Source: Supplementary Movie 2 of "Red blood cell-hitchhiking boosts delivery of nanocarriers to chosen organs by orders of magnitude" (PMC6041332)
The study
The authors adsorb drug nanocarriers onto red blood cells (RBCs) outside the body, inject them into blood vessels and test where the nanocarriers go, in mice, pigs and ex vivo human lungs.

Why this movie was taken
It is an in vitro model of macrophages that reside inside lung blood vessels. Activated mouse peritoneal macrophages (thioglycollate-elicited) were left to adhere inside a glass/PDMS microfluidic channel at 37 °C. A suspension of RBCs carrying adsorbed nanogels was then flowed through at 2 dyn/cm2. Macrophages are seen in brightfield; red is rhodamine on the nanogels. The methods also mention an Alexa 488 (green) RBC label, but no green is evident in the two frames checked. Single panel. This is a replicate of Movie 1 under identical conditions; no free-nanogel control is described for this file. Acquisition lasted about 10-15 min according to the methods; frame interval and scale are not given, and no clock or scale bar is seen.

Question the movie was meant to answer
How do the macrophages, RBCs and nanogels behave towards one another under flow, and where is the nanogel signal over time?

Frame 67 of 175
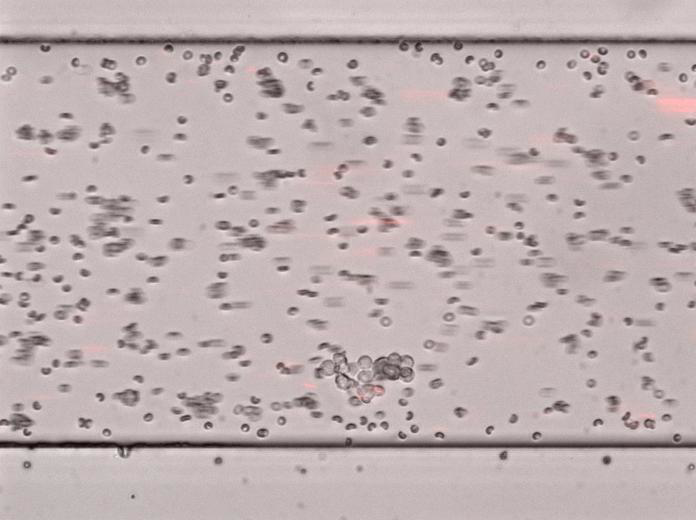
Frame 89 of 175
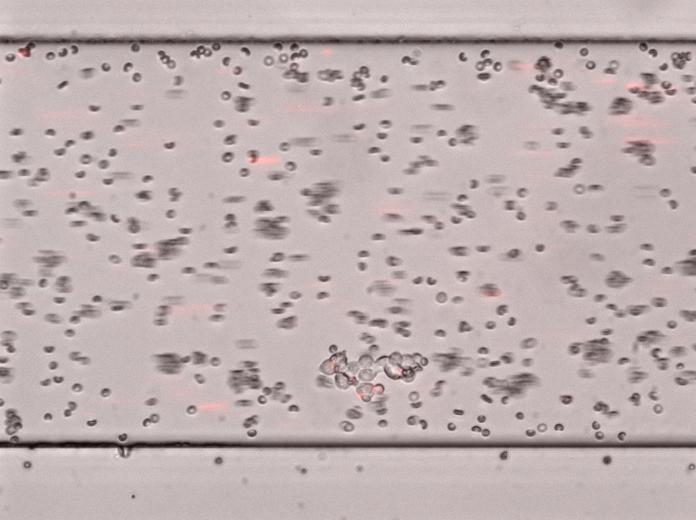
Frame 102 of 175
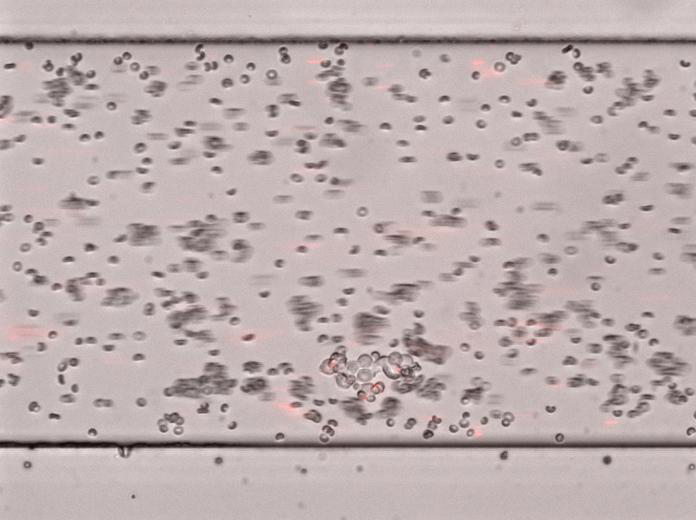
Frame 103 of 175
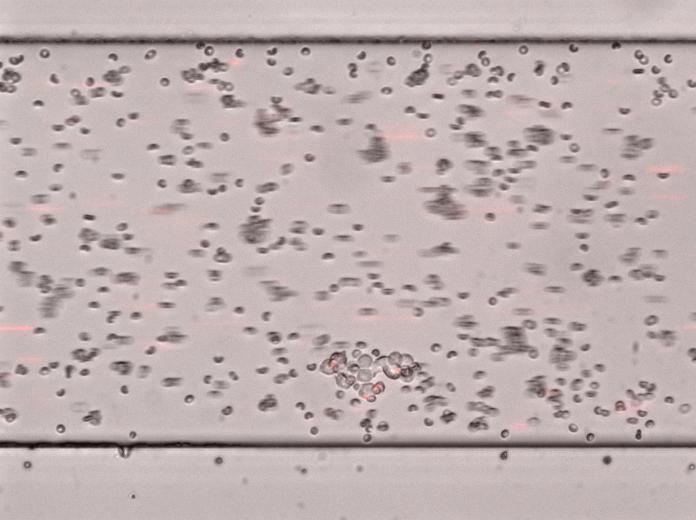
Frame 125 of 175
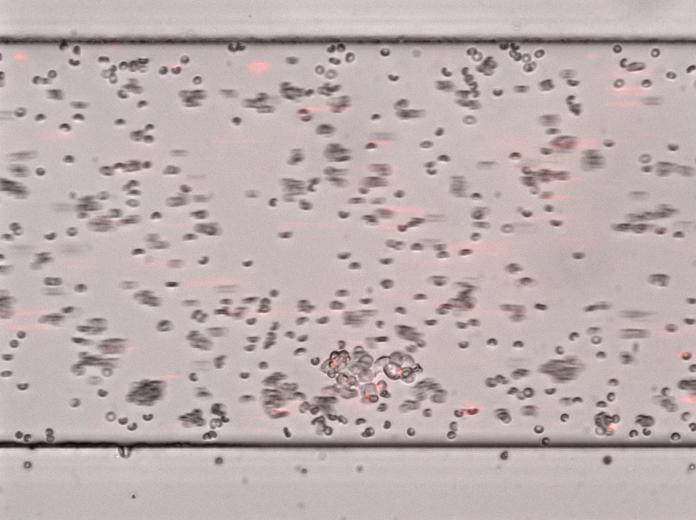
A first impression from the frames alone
Rhodamine stays on macrophages after contacting RBCs have left. Seen: rhodamine is absent at frame 1 and moves only as streaks until about frame 51. It then remains at the protruding site once a covering RBC clump clears at 53, at the downstream end when a clump thins at 70, and at a stronger level after contacts at 133-134 and 171-173. Inference: macrophage-side bonds outlast RBC contact and can outcompete the RBC-nanogel bond under shear, so cargo is handed over without the carrier being eaten. Free aggregates arriving with the RBCs remain possible.

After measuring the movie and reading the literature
Macrophages keep nanogel after red cells pass
Macrophages stuck in a flow channel gain lasting nanogel signal as red blood cells pass, as the authors already report, but only about half of the lasting patches are clearly free of a red cell still attached.

What the movie cannot show comes first. RBC membrane is not visible in colour, there is no free-nanogel movie, and brightfield and red seem not to be taken at one instant. So neither bond competition under shear nor the fate of the carrier was tested.

Macrophages do gain nanogel and keep it. At the protruding macrophage red is absent up to frame 50, appears at 51, and is present in every frame from 53 on, with a threefold step at frames 133-134. Four lasting patches form on the island in all. Off the island, none of 156 regions holds signal for more than four frames, so passing streaks are not the cause. The last rise, at 171-173, has only two later frames and has largely fallen back.

Have the red cells left? Only in part. Two of the four patches, the left rim of the protruding cell and the downstream end, lie over almost no dark pixels for a stretch (0.02 at frames 95-109 and 0.03 at frames 72-90). At the brightest patch, dark material was added and RBC-sized bodies stay, one ringed by the strongest red. The upper-left patch is unclear.

In Movie 1 a large RBC clump crosses a small cluster at frame 17 and a bright lasting patch is there at frame 18. This repeats persistence in the one cluster, but 4 of 4 single cells gained no lasting red, and dark pixels under the patch rose too. Red may have come as an aggregate with the clump. When flow slowed, matching red spots to RBCs beat mismatched frames clearly in 1 of 8 frames, so it does not decide.

The source paper already says that macrophages separated nanogels from the carrier and released RBCs while keeping the nanogels, citing both movies. Fig. 3c gives the free-nanogel control with no gain, and its stills show green RBCs still attached. PMC5785499, the nearest other paper opened, states transfer to vascular cells but images no macrophages under flow in the passages read.

What is left is small: signal arrived mainly in one step at two sites, while two other regions climbed gradually. The finding is real in outline, overstated on RBC departure, and already published.

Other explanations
1) Free or shed nanogel aggregates travelling with the RBCs are captured directly, about 25%. For: at the slow end of Movie 1 about 26-36 bright spots against an estimated 465-500 RBCs; 7-19% of spots lie on an RBC as displayed. Against: shifting the red channel raises overlap to 57-70%, always leftward (dx -20 to -42 px); but only 1 of 8 frames (185: 0.67, null maximum 0.32) clearly beats every mismatched-frame null, and frames 180, 182 and 184 exceed theirs by only 0.01-0.03, so the test does not decide. Fig. 3c free nanogel gives no gain, but it does not test aggregates shed from RBCs. The test that would decide, RBCs mixed with free nanogel, is not available.
2) Red sits on RBCs still attached or being eaten, about 18% as the main account and very probably part of the signal at the protruding cell. For: checks. Against: left rim at frames 95-109 (dark fraction 0.02) and downstream end at 72-90 (0.03).
3) Artefact of streaks, scaling or drift, under 2%: 0 of 156 control regions.

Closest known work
PMC6041332 (source; passages, Figs 3 and 4 opened): same experiment, same conclusion; left over are only the stepwise time course and the count of patches with RBC-sized bodies still present. PMC5785499 (passages opened): nearest other paper; states NP transfer from RBCs to vascular cells and finds that lysozyme-dextran nanogels do not agglutinate RBCs; no macrophages under flow in the passages read. PMC4803339 (opening only): RBC-bound polystyrene transfers to lung vessels without overt RBC loss. PMC9287723, PMC12047439 (openings only): adsorption, not handover. Searches for immune-complex transfer and CR1 immune adherence found nothing relevant; that parallel is general knowledge only.

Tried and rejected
Red-spot/RBC overlap at slow flow in Movie 1: first mask too loose; tighter mask gave a consistent leftward offset but beat the nulls clearly in 1 of 8 frames. First background-run test gave 81 because a tile could touch the island; repeated without it, maximum 4. My earlier reading that Movie 1 shows red with no RBC under it: dark pixels under the red core rise 88 to 149 of 384, so withdrawn as proof; the cells also shift, so it does not prove an RBC either. Green channel as RBC label: no green signal seen. Visible RBC clumps at the slow end of Movie 1 sit oddly with Fig. 4a-b, but with no nanogel-free RBC control in the channel this was not pursued.

